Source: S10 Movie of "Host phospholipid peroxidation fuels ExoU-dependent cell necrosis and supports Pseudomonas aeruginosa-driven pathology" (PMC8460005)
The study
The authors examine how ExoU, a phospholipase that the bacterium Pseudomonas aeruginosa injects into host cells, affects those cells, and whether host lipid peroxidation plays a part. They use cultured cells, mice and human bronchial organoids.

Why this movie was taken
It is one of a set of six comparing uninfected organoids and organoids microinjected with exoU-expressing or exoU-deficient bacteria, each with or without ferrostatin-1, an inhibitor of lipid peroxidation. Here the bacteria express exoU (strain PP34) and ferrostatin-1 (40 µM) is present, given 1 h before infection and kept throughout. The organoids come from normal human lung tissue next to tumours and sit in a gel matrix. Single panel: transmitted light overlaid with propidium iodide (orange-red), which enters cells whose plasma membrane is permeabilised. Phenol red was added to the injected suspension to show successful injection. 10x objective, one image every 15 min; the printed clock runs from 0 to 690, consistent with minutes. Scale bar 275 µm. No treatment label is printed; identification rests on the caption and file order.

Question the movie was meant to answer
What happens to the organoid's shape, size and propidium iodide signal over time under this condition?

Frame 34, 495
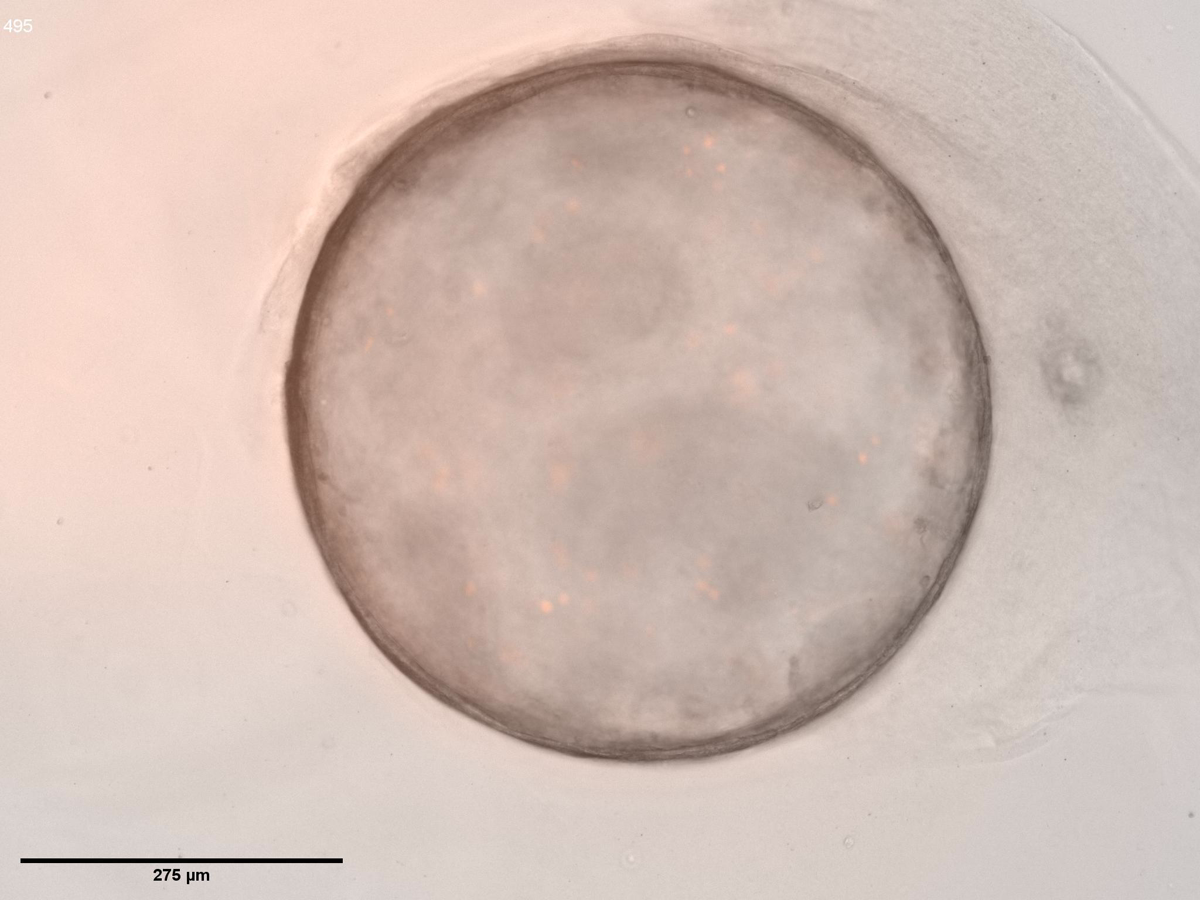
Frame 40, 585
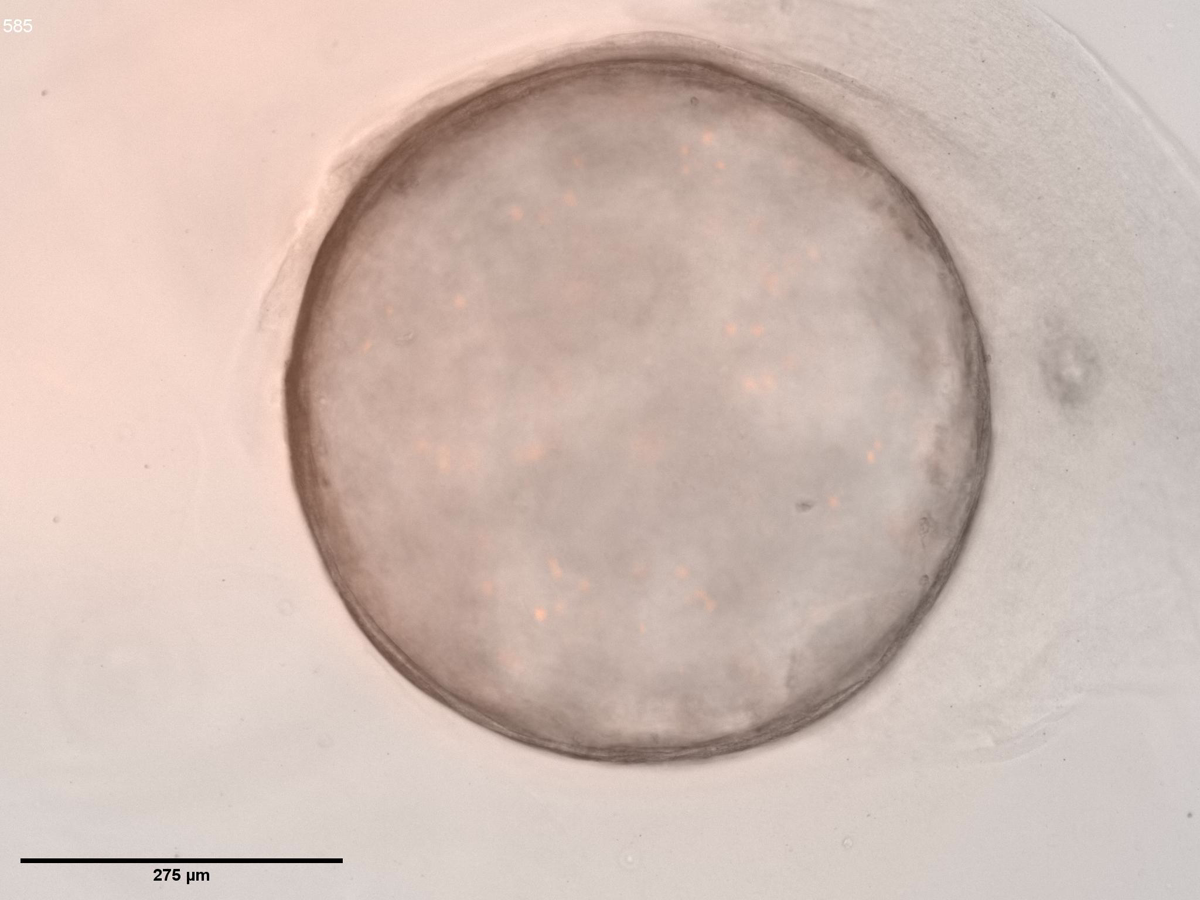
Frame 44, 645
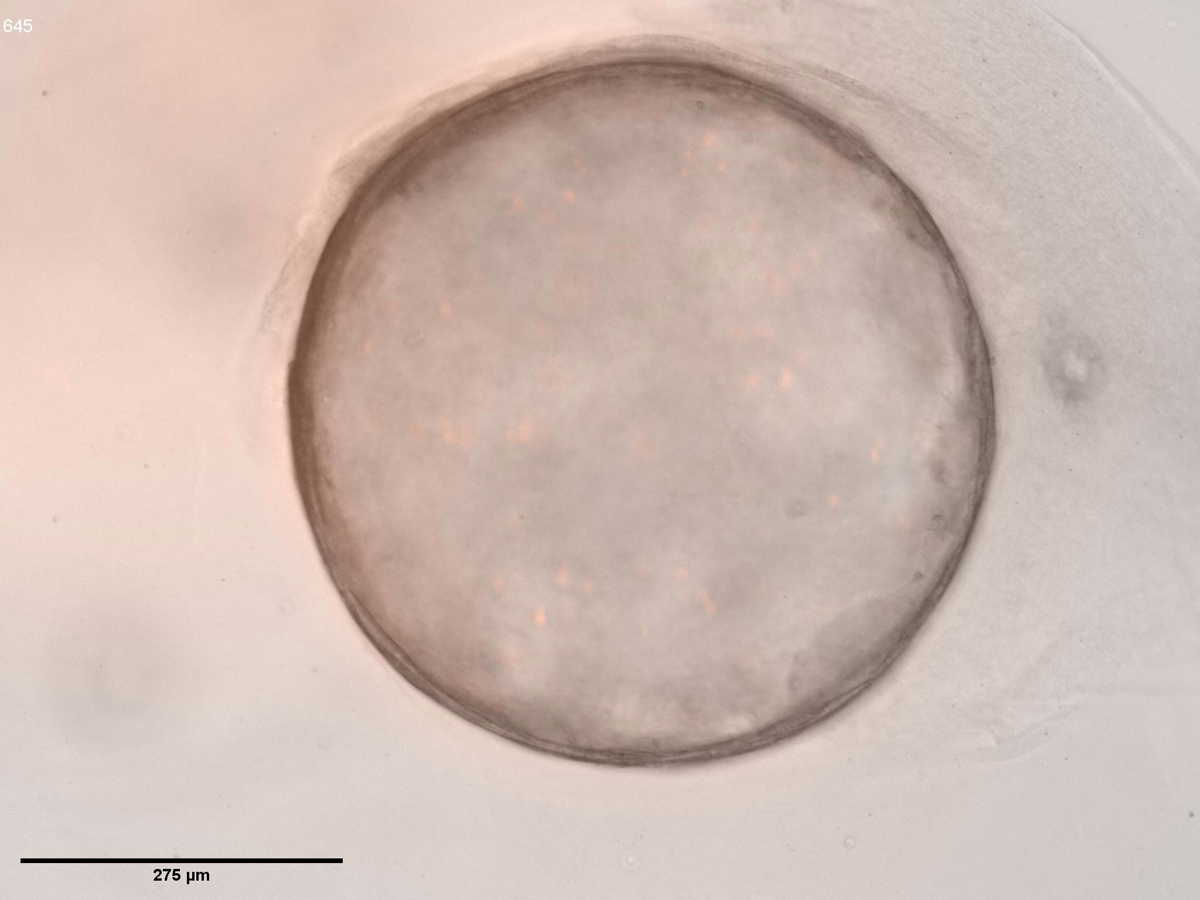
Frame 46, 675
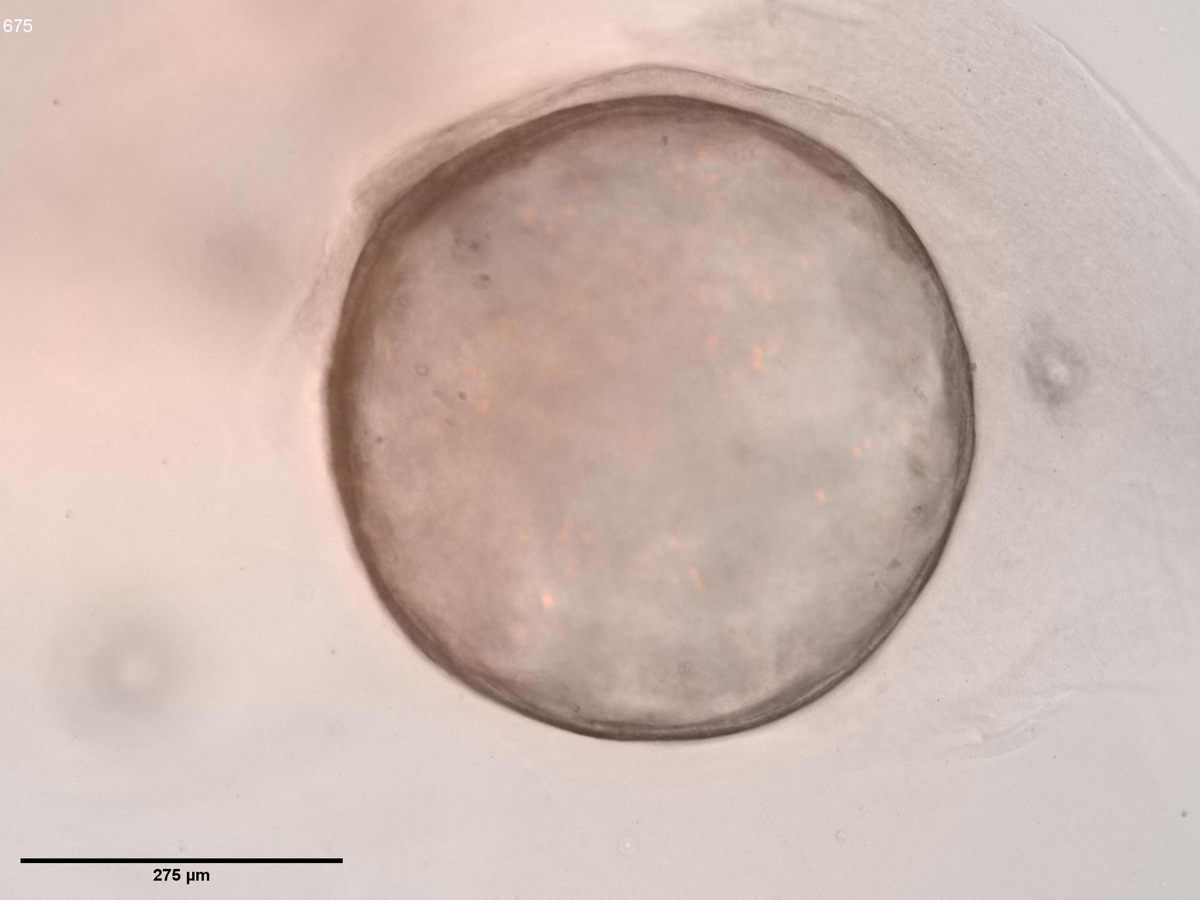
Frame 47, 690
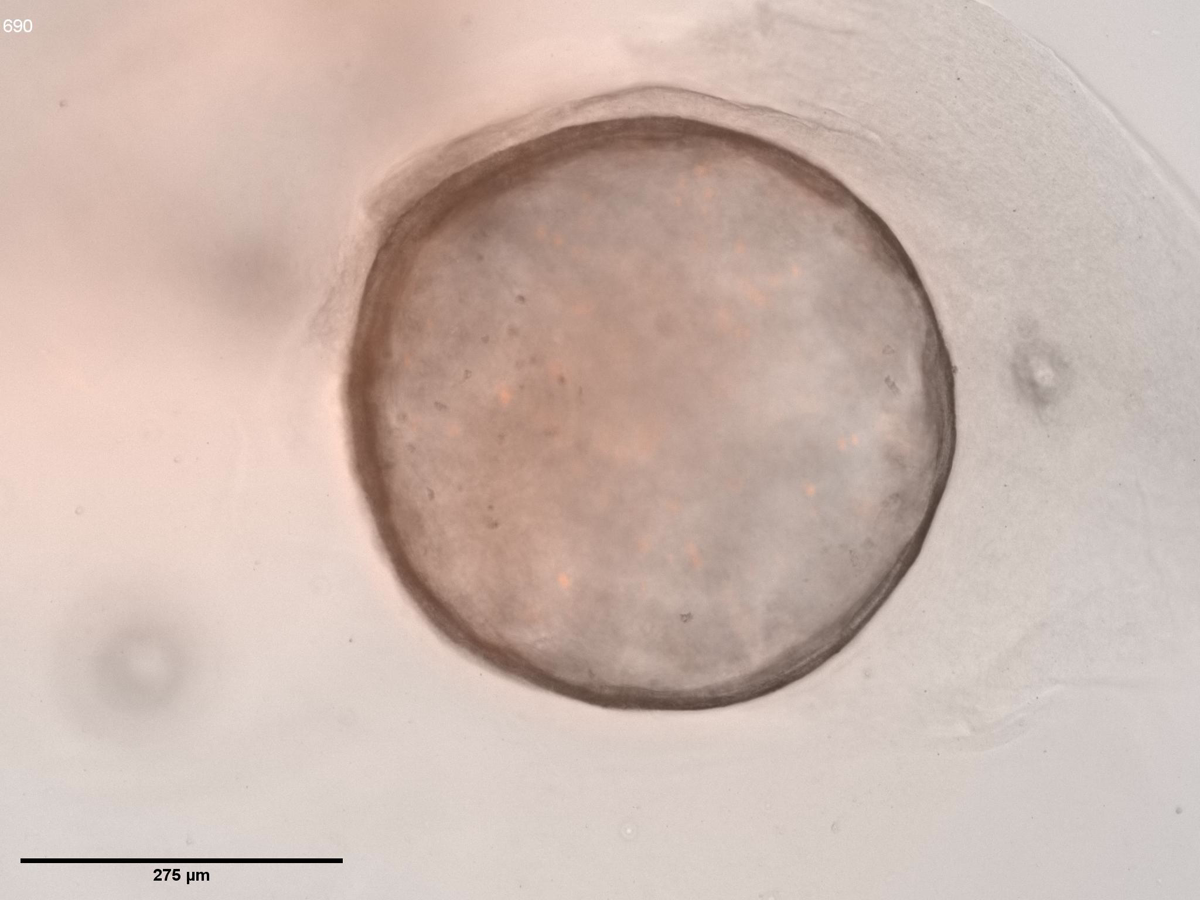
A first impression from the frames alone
Organoid fails suddenly as a fluid container after an 11-hour seal, before any confluent propidium iodide patch. In the frames, diameter holds near 603 µm until about clock 645, then reads about 590, 552 and 510-515 µm at 660, 675 and 690, while propidium iodide points in focus stay scattered. The last two steps are similar in size (about 38-40 µm), with no slowing yet. Inference: passive recoil through a fixed hole should slow as pressure falls, so a widening breach, progressive junction opening or active contraction deserves consideration. From other work, ExoU collapses the cytoskeleton before the plasma membrane fails (PMC4111512). Ferrostatin-1 might therefore limit membrane lysis without preserving junctions. Overinflation rupture without infection could look the same.

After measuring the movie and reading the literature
Infected lung organoid deflates suddenly near cell death
One drug-treated human airway organoid carrying toxin-producing Pseudomonas swelled for about nine hours and then lost about 40% of its volume in 45 minutes, with a dead-cell patch appearing at the start of shrinkage or up to one 15-minute frame later, so the movie cannot say which came first.

The tests that would decide this claim cannot be run on this file: there is no barrier dye, junction marker, focal stack, fast sampling or replicate organoid. What can be tested is the order of shrinkage and dead-cell dye, and it comes out ambiguous.

The deflation is real. In this one organoid the diameter falls from 606 µm at clock 645 to 514 µm at 690, about 39% of its volume. It was not static before: it shrank by about 30 µm early on, then swelled by 46 µm over nearly nine hours.

The claim was that it failed before any confluent dead-cell patch. A broad orange patch does appear on the left half, but much of the raw brightening could be the wall crowding together as it shrinks. After correcting for that, a local patch is clear at frames 46 and 47, weak and ambiguous at frame 45, where shrinkage is already clear, and limited to 5-18% of the disc at the end. So dye onset is simultaneous with shrinkage or up to one 15-minute frame later. Gel outside also darkens, and a round body appears, 90 minutes or more before shrinkage; whether these are escaped contents, bacteria or something else is unknown.

Collapse occurs in 2 of 2 exoU-expressing organoids and 0 of 4 others. In the one without ferrostatin-1, the order runs against the claim: dye area doubles and keeps growing while the organoid is still swelling, material appears outside at about 450-465, and only then does the outline shrink. That ring is defocused and may include luminal debris, so even there 'death first' rests on one organoid.

The argument that steady shrinkage implies a widening breach or contraction does not hold. The outflow ratio of the last two steps, 0.92, has errors spanning slowing and none; a fixed hole fits, and widening is not excluded.

The paper reports ExoU-dependent collapse and attenuation by ferrostatin-1. Figure 4G shows this organoid smaller and more orange at 11h45, and its plotted dye curve starts rising at about 10-12 h. Cytoskeletal damage before membrane failure is known in single ExoU-intoxicated cells (PMC4111512). What remains is a timing detail in one organoid. I favour the ordinary reading, death and breach close together (about 60%), and give about 13% to a local leak preceding most lysis under the drug.

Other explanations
1. Junctions or cytoskeleton fail before plasma membranes, with ferrostatin-1 limiting only lysis (15%). For: shrinkage is clear one frame before an unambiguous PI patch; gel darkens earlier still; ExoU disrupts focal adhesions and actin before membrane failure in single cells (PMC4111512). Against: a 15 min lead is at the sampling limit; weak PI upturn already at frame 45; S9 has PI first. No barrier or junction marker.
2. Bacteria or contents in the gel damage the wall from outside (15%). For: smear and round body grow before shrinkage; organoids were re-seeded in fresh matrix after injection, so carry-over is possible (inference). Against: the bodies are unidentified.
3. Active contraction or a widening hole (5%). The absence of slowing is not a test: the ratio of the two full outflow steps is 0.92, 95% range 0.82-1.04 for 1 µm error and 0.72-1.17 for 2 µm. A fixed hole fits; widening is not excluded. S9, followed longer, slows. Culture medium contained 5 µM Y-27632; its presence during imaging was not established.
4. Overinflation or reopened injection site (5%). For: early dip, later 46 µm swelling. Against: uninfected S8 reached 622 µm without collapse. Not a matched control: whether S7 and S8 were mock-injected was not established, and neither exoU- organoid swelled.

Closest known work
PMC8460005 (source, opened): reports ExoU organoid collapse and ferrostatin-attenuated PI from these movies. Left over: timing of diameter against PI, and earlier gel darkening, in one organoid.
PMC4111512 (opened, passages): nearest outside paper for the order; ExoU causes focal adhesion loss, actin depolymerisation and cytoskeletal collapse before loss of membrane integrity in HeLa cells and fibroblasts. No cyst, luminal pressure or ferrostatin-1.
PMC7343996 (opened, passages): microinjected pathogenic E. coli destroys the barrier of human intestinal organoids, measured by luminal FITC-dextran loss; no ExoU or shrinkage kinetics in passages read.
PMC10449475 (opened, passages): PI in airway organoids microinjected with M. abscessus; no collapse described in passages returned.
PMC10674794 and PMC8878379 (search abstracts only): toxins and junction proteins in colon organoid monolayers; ExoU damage to lung endothelium.

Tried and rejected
My first reading, that the PI patch clearly starts in the same frame as shrinkage and covers 59% of the disc, was withdrawn: it ignored compaction, and corrected coverage is 5-18% at frame 47 with frame 45 ambiguous. S9 circle fits were unreliable (inliers 0.58-0.97; a false 524 µm at frame 35), so width was used. PI spot count fell from 25 to 11, probably through blur and overlap; it gives no support for rising death but was not used as evidence against it. Fixed-hole modelling could not constrain rest size (0 to about 440 µm) and was dropped as a test. Searches returned no paper timing barrier loss against lysis in ExoU-infected cysts; eight searches cannot show absence.

